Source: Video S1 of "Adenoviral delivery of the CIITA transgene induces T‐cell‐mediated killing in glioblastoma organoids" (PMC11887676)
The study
The authors infect patient-derived human glioblastoma organoids with a replication-deficient adenovirus carrying CIITA, the master regulator of MHC class II genes, and test how the organoids fare when co-cultured with human immune cells.

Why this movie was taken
It compares four conditions in co-culture with peripheral blood mononuclear cells (PBMCs) from healthy donors. Panels: non infected (top left), Ad-null, virus without transgene (top right), Ad-CIITA mutant, single amino acid substitution (bottom left), Ad-CIITA, wild type (bottom right). The text points to P3 organoids whose tumor cells express dsRed (shown orange over a grey transmitted-light image); PBMCs are unlabelled. Incucyte S3, 4x. In the protocol, organoids are imaged daily for 3 days after seeding/infection, PBMCs are then added, and imaging is every 4 h. Printed clocks run from 0 to about 4 d 19 h, differing slightly between panels; whether zero is seeding/infection or PBMC addition is not stated. Scale bar 1 mm; field 3.10 x 2.28 mm. A screen-recording toolbar in the last frame is an artefact.

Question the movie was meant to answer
Do the shape and dsRed signal of the organoids change over time in co-culture, and does this differ between the four conditions?

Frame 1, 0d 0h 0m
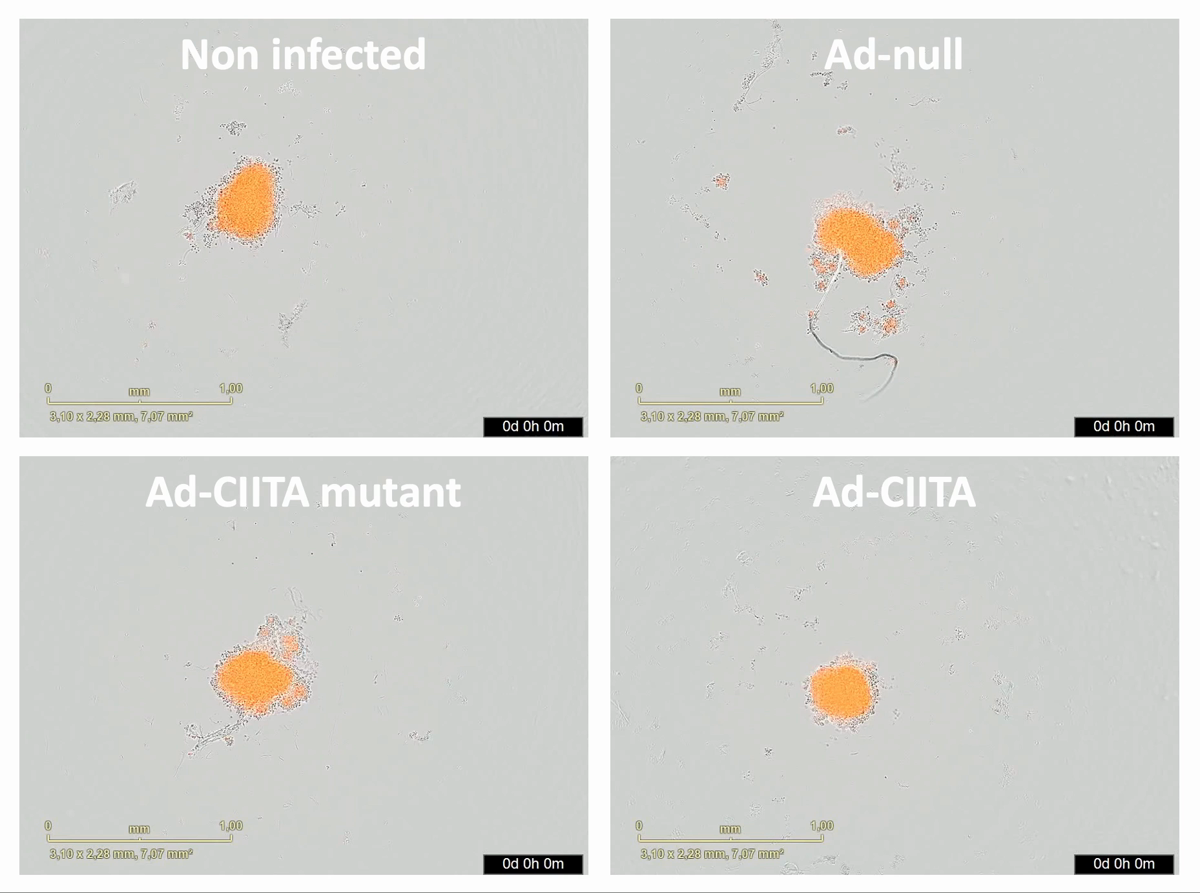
Each organoid is a ball of patient-derived glioblastoma cells held together by cell-cell contacts and matrix. The tumor cells make dsRed, so the signal tracks their mass and packing; because dsRed is a long-lived protein, its loss would lag behind injury. CIITA binds no DNA itself: it docks on the factors assembled at MHC class II promoters and recruits the transcription machinery. Wild-type CIITA should therefore make tumor cells display class II, which CD4 T cells in donor PBMCs could recognise, probably largely as foreign HLA. CIITA also enhances class I expression [PMC3868913], so CD8 T cells could respond too, and effects independent of both are possible. Ad-null controls for the virus, and the mutant tests whether the effect depends on one CIITA residue.

At this point all four organoids are compact and densely dsRed-positive, roughly 0.3 to 0.5 mm across, with no sign of collapse. Loose unlabelled cells or debris fringe them, and small dsRed-positive clusters lie beside the Ad-null and mutant organoids, probably shed or not yet incorporated tumor cells. The wells lack the dense carpet of small round cells expected of added PBMCs, so this is probably before their addition, though the clock does not settle it. The organoids already differ in size and shape, the Ad-CIITA one being smallest and roundest, so each must be compared with its own start.

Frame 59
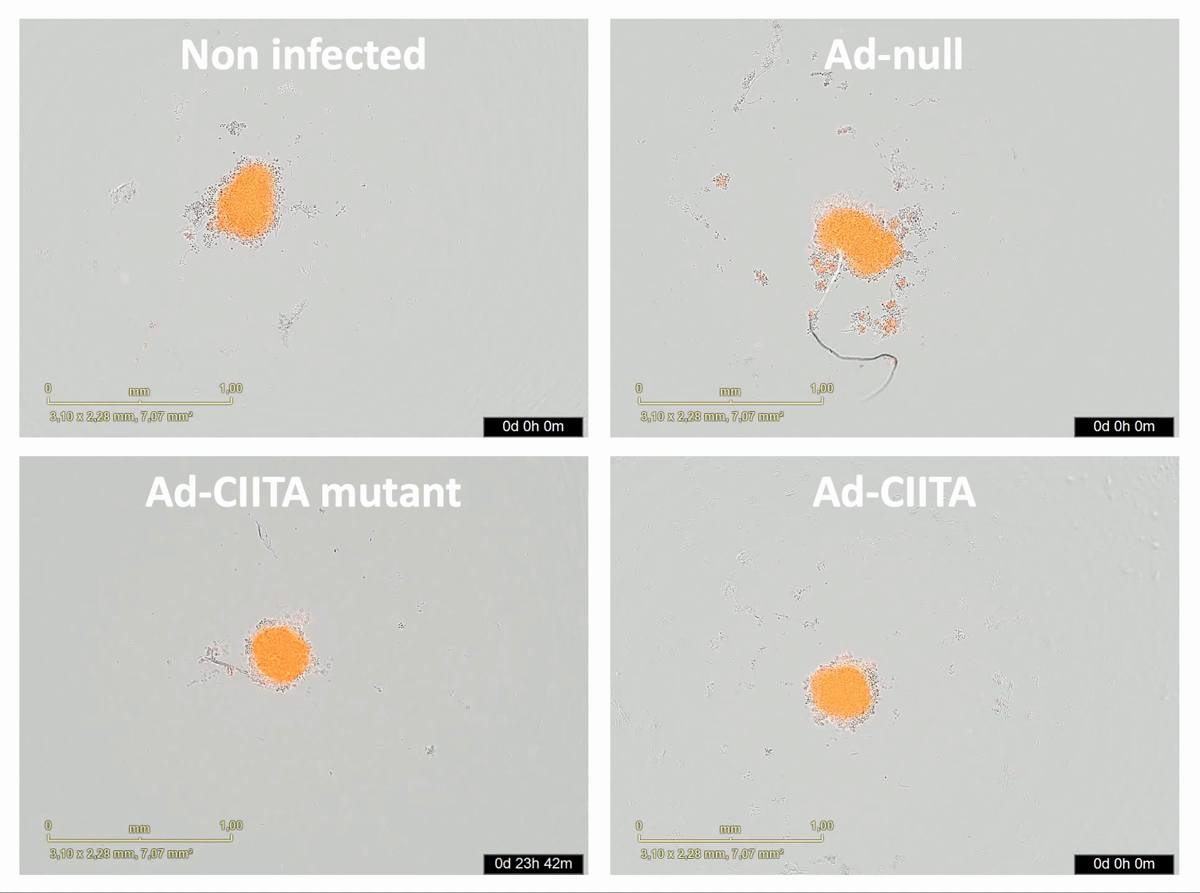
Over its first day the Ad-CIITA mutant organoid has compacted. Its tumor cells have gone from an oval about 0.4 mm long with dsRed-positive side clusters to a nearly round ball about 0.3 mm across, and most of those clusters are gone. In other spheroids, cadherin adhesion and actomyosin tension round aggregates up within about a day, so the clusters were probably drawn in. The change falls within a single imaging gap, so they could instead have detached and drifted away. The smaller outline need not mean cell loss, because the ball may have thickened vertically, and dsRed remains dense with no sign of break-up.

This says nothing yet about the mutant protein, because the other three panels still show time zero. The step of nearly 24 h, and the continued absence of a PBMC carpet, fit the daily imaging before PBMC addition, so the clock probably starts at seeding/infection and the rounding probably occurred without immune cells.

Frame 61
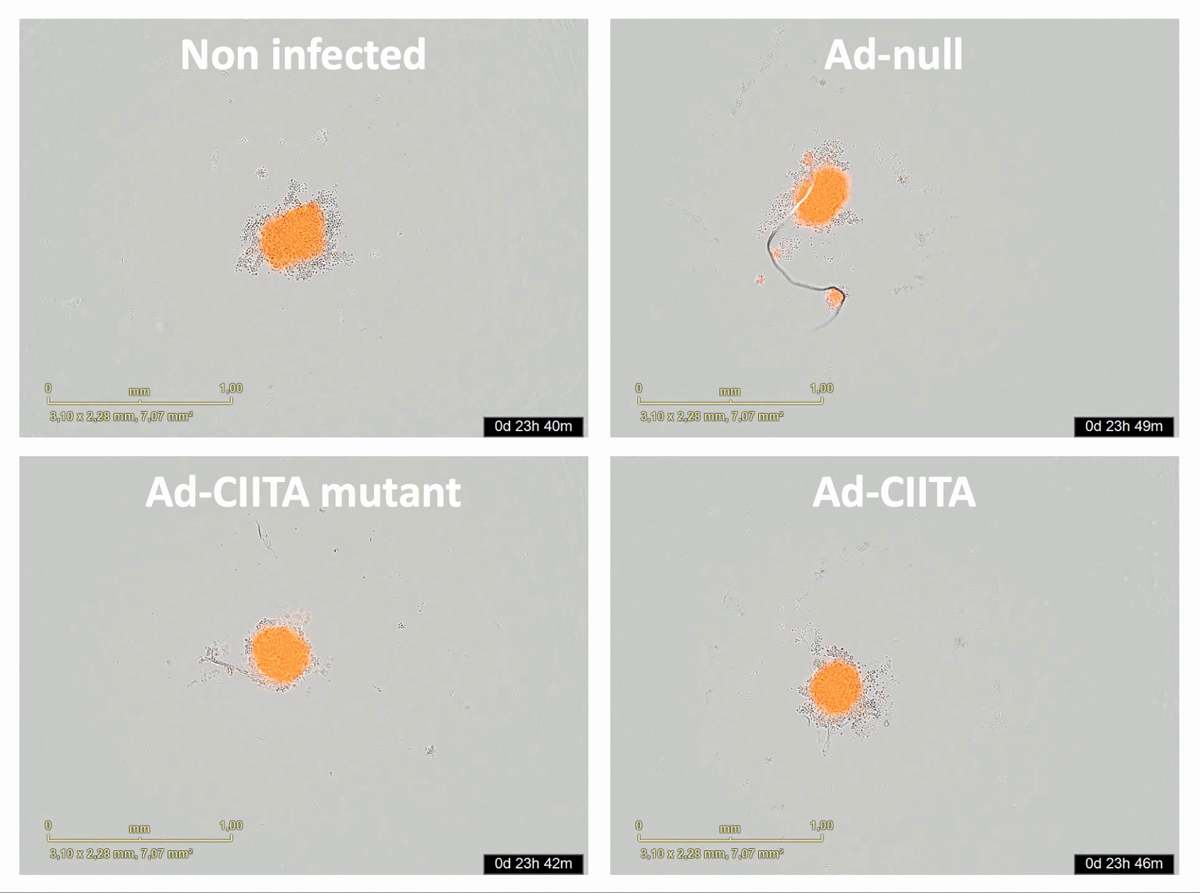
Compaction is not specific to the mutant: over the same first day the Ad-null tumor cells have drawn together from a lobed mass about 0.5 mm long into an oval of roughly 0.3 mm, and the Ad-CIITA organoid has tightened slightly into a rounder ball just under 0.3 mm. Several Ad-null side clusters are gone and a few compact ones remain, consistent with merging through cell adhesion and cortical tension, although drifting away is still possible. The non-infected organoid has shifted about 0.3 mm and stayed angular, with little loss of area, so it is not firmly anchored. With one organoid per condition, this difference cannot be pinned on virus.

The unlabelled fringe has grown around the non-infected and Ad-CIITA organoids while loose material nearby has thinned, so cells or debris probably collected there; some may be dying cells shed by the organoid. There is still no PBMC carpet, and dense dsRed in all four shows no early tumor-cell loss from infection or wild-type CIITA.

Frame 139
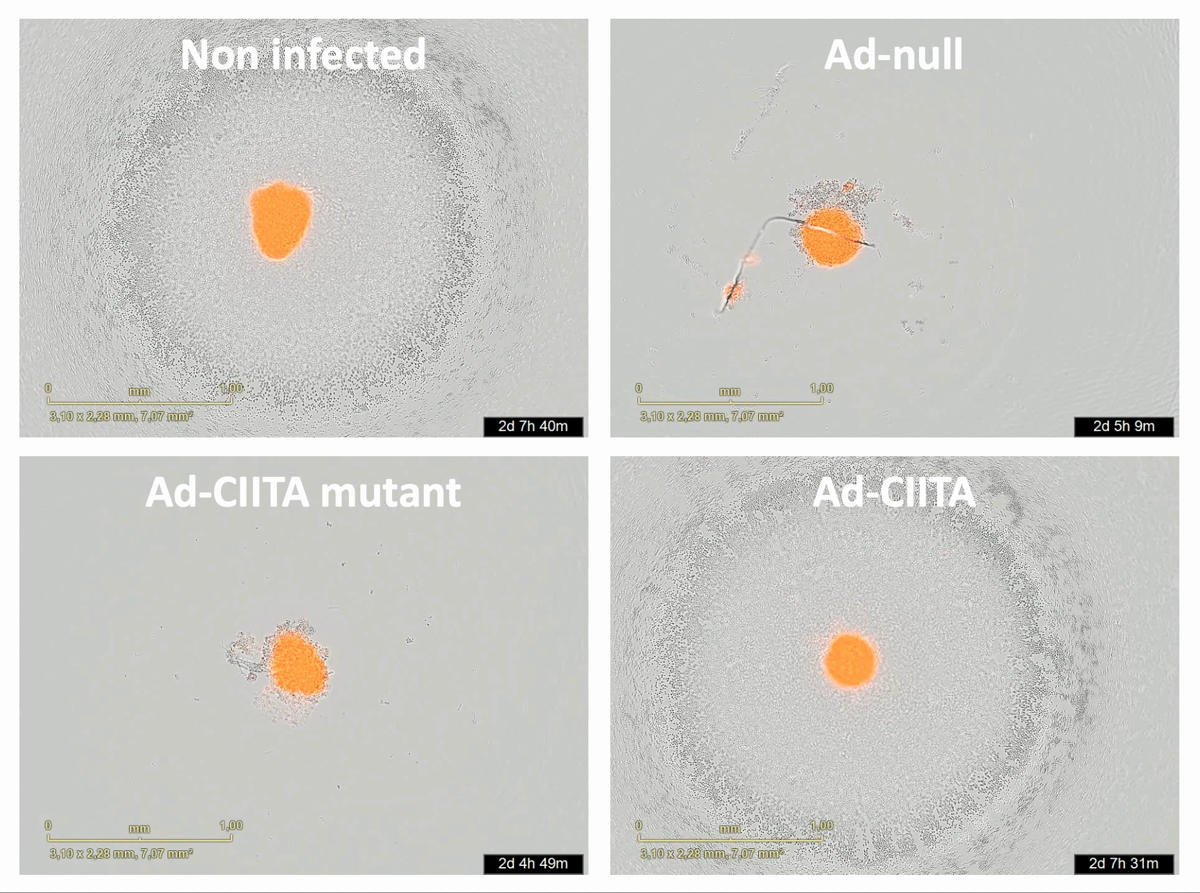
Donor PBMCs have now reached the non-infected and Ad-CIITA organoids. Between about 2 d 5 h and 2 d 7.5 h, a carpet of small unlabelled round cells appears around both, with a denser ring about 1.9 mm across in the non-infected well and 2.4 mm in the Ad-CIITA well. So sudden an arrival means addition and settling, not proliferation. The ring probably reflects well curvature and focus rather than immune cells avoiding the tumor. The Ad-null and mutant panels still show about 2 d 5 h, before PBMCs, so a missing carpet there is not a biological difference.

Before addition, the Ad-null cells finished rounding up, while the mutant organoid became oval and rough-edged, perhaps by loosening or shedding at its surface, without immune cells. The non-infected organoid smoothed into a teardrop by about 2 d 3 h and its dsRed-positive area rose by about a fifth, through growth or by turning a broader face to the camera; at PBMC addition it turned again, probably by liquid handling.

The Ad-CIITA organoid remains a dense ball just under 0.3 mm, so two days of infection caused no visible tumor loss. T cells usually need hours to days to recognise targets, activate and kill, so its intact dsRed is the baseline, not evidence of resistance.

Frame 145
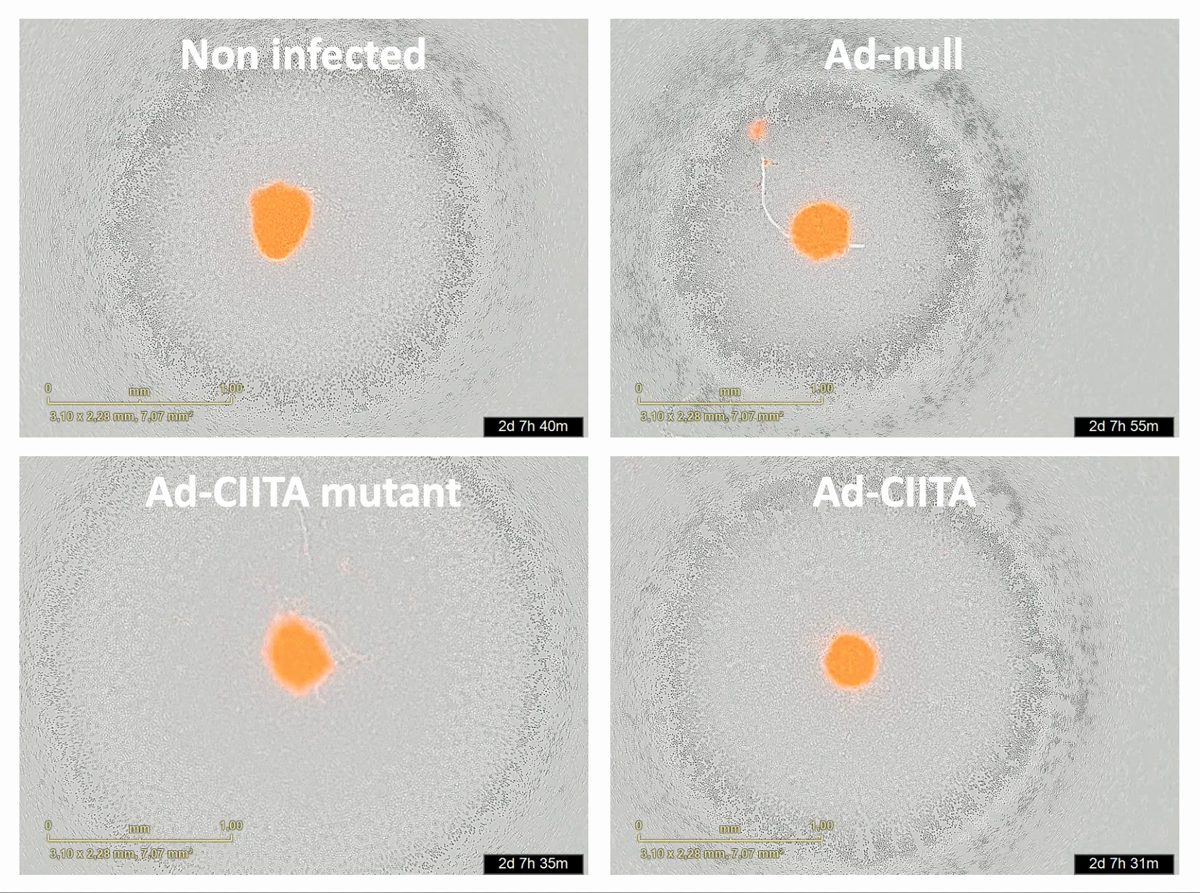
Donor PBMCs have now settled around the Ad-null and mutant organoids too, so all four tumors share a co-culture baseline at about 2 d 7.5 h to 8 h. The earlier lack of cells in these two wells was indeed only timing. The dense ring is about 1.6 mm across in the Ad-null well and nearly 3 mm in the mutant well, where the organoid itself is blurred; this supports focus and well shape over immune cell behaviour.

The Ad-null tumor cells remain a dense ball of about 0.3 mm. Their satellite clusters have moved along with a contaminating fibre to which they seem attached, probably swept by the added liquid rather than migrating. The loose fringes have been dispersed or hidden among PBMCs, and small dsRed-positive specks now lie scattered near the mutant organoid, probably cells washed off its loosened surface. Its softer, broader edge is largely defocus. This is too soon for visible T-cell killing.

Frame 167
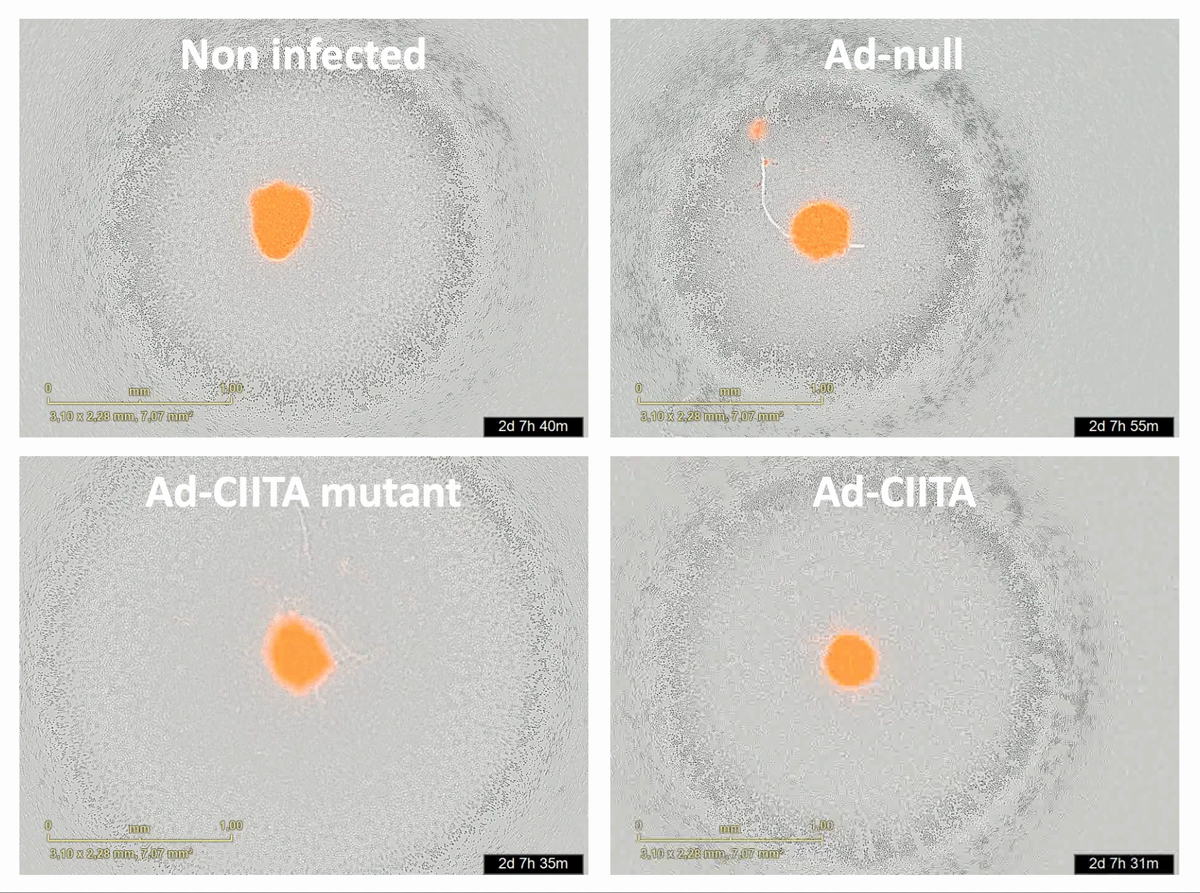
No biological time has passed: all four clocks are unchanged, and the four organoids keep the same outlines, positions and dense dsRed, so the tumor cells remain at their co-culture baseline. The PBMC lawn around the Ad-CIITA organoid looks coarser only because of video compression, and should not be read as T cells clustering, which in other co-cultures is an early sign of activation. The slightly weaker specks near the mutant organoid are likewise not evidence of cell loss.

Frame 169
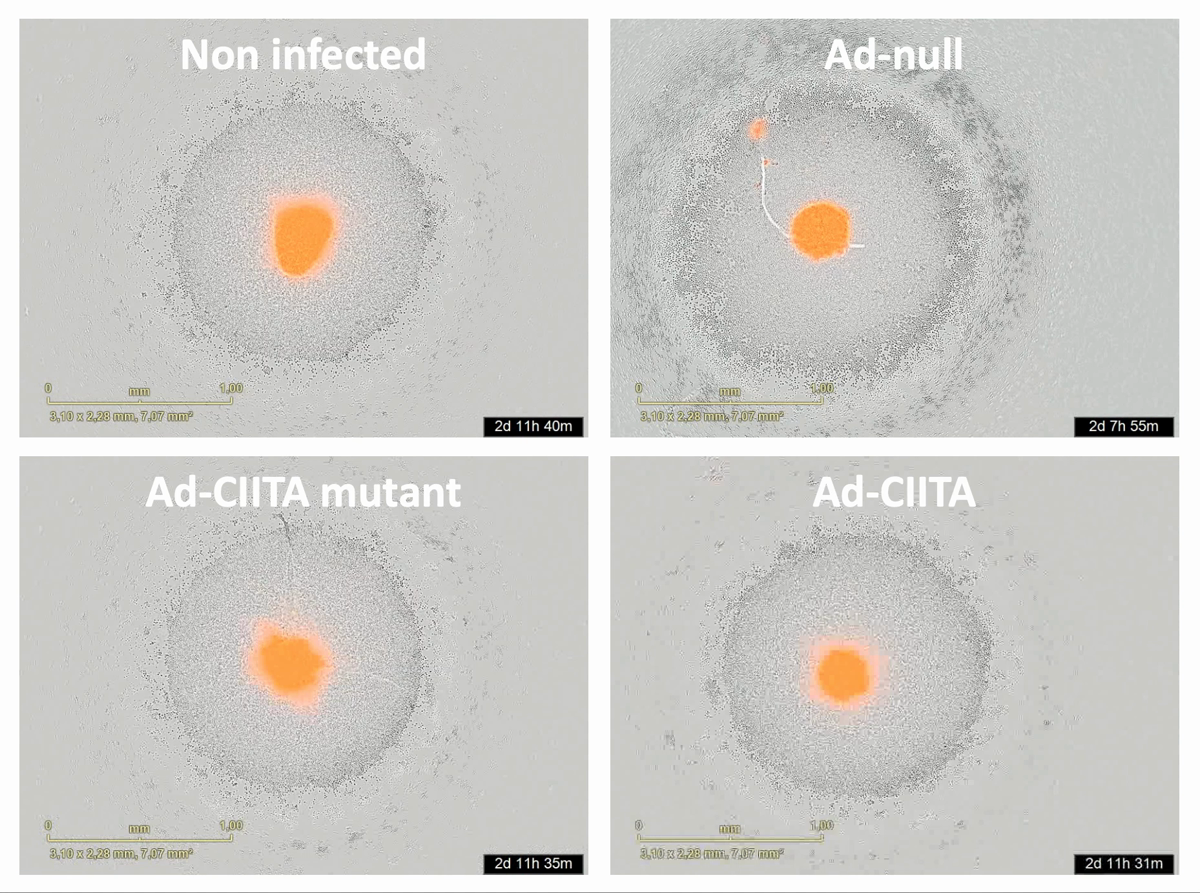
Over the first 4 h of co-culture, the PBMCs have gathered into a crowded disc about 1.4 mm across around the non-infected, mutant and Ad-CIITA organoids, leaving only scattered cells outside. This is probably mostly gravity: round, weakly adherent cells rolling down a curved well floor, which brings immune and tumor cells into contact. Three similar discs, including one without virus, argue against CIITA-driven recruitment, though chemotaxis and cell-cell adhesion may contribute. The inward movement corrects the earlier emphasis on focus: the wider rings were probably partly real cells still settling.

The tumor cells keep dense dsRed cores, with Ad-CIITA still just under 0.3 mm across, so killing is not yet visible. The new soft halos appear in all three and probably come from defocus or scattering by PBMCs, not shed tumor cells. The mutant organoid looks more irregular, and its nearby specks may have been swept in or hidden. Ad-null has not advanced and cannot be compared yet.

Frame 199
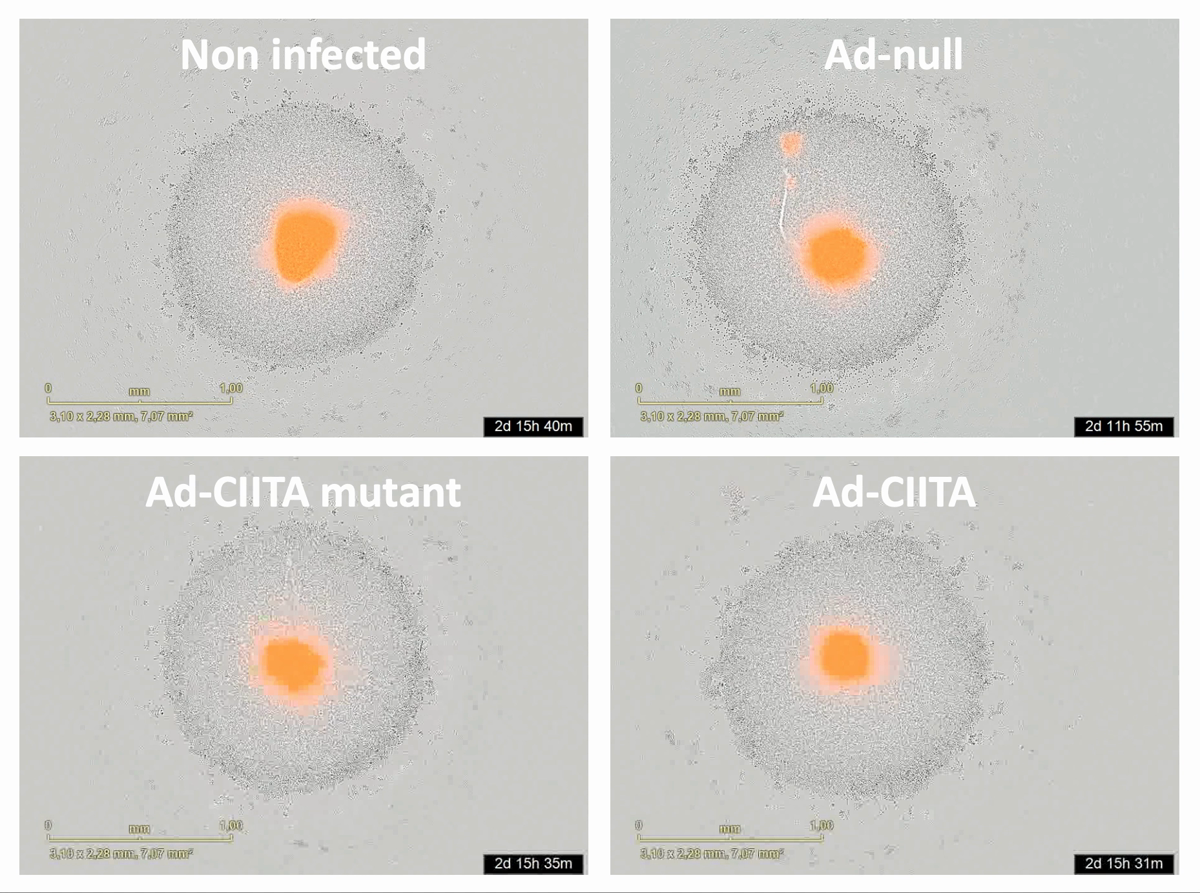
Ad-null now catches up: within its first 4 h of co-culture, its PBMCs have collapsed from broad outer rings into a crowded disc about 1.4 mm across around the tumor cells. All four wells thus make the same disc, with or without virus or CIITA, which strengthens the case for settling down the well floor over recruitment by class II. The Ad-null organoid gains its soft halo in the same step, while its core stays about 0.3 mm across and its satellite clusters blur but persist. This fits light scattering or a focus shift, perhaps because PBMCs pile around or beneath the organoid, better than tumor-cell shedding.

In the other wells, now about 8 h into co-culture, the discs hold their size and the dsRed cores remain dense. The Ad-CIITA organoid has moved about 0.1 mm within its disc without shrinking, so it is still loosely held. If T cells are recognising class II, that has not yet produced visible tumor loss.

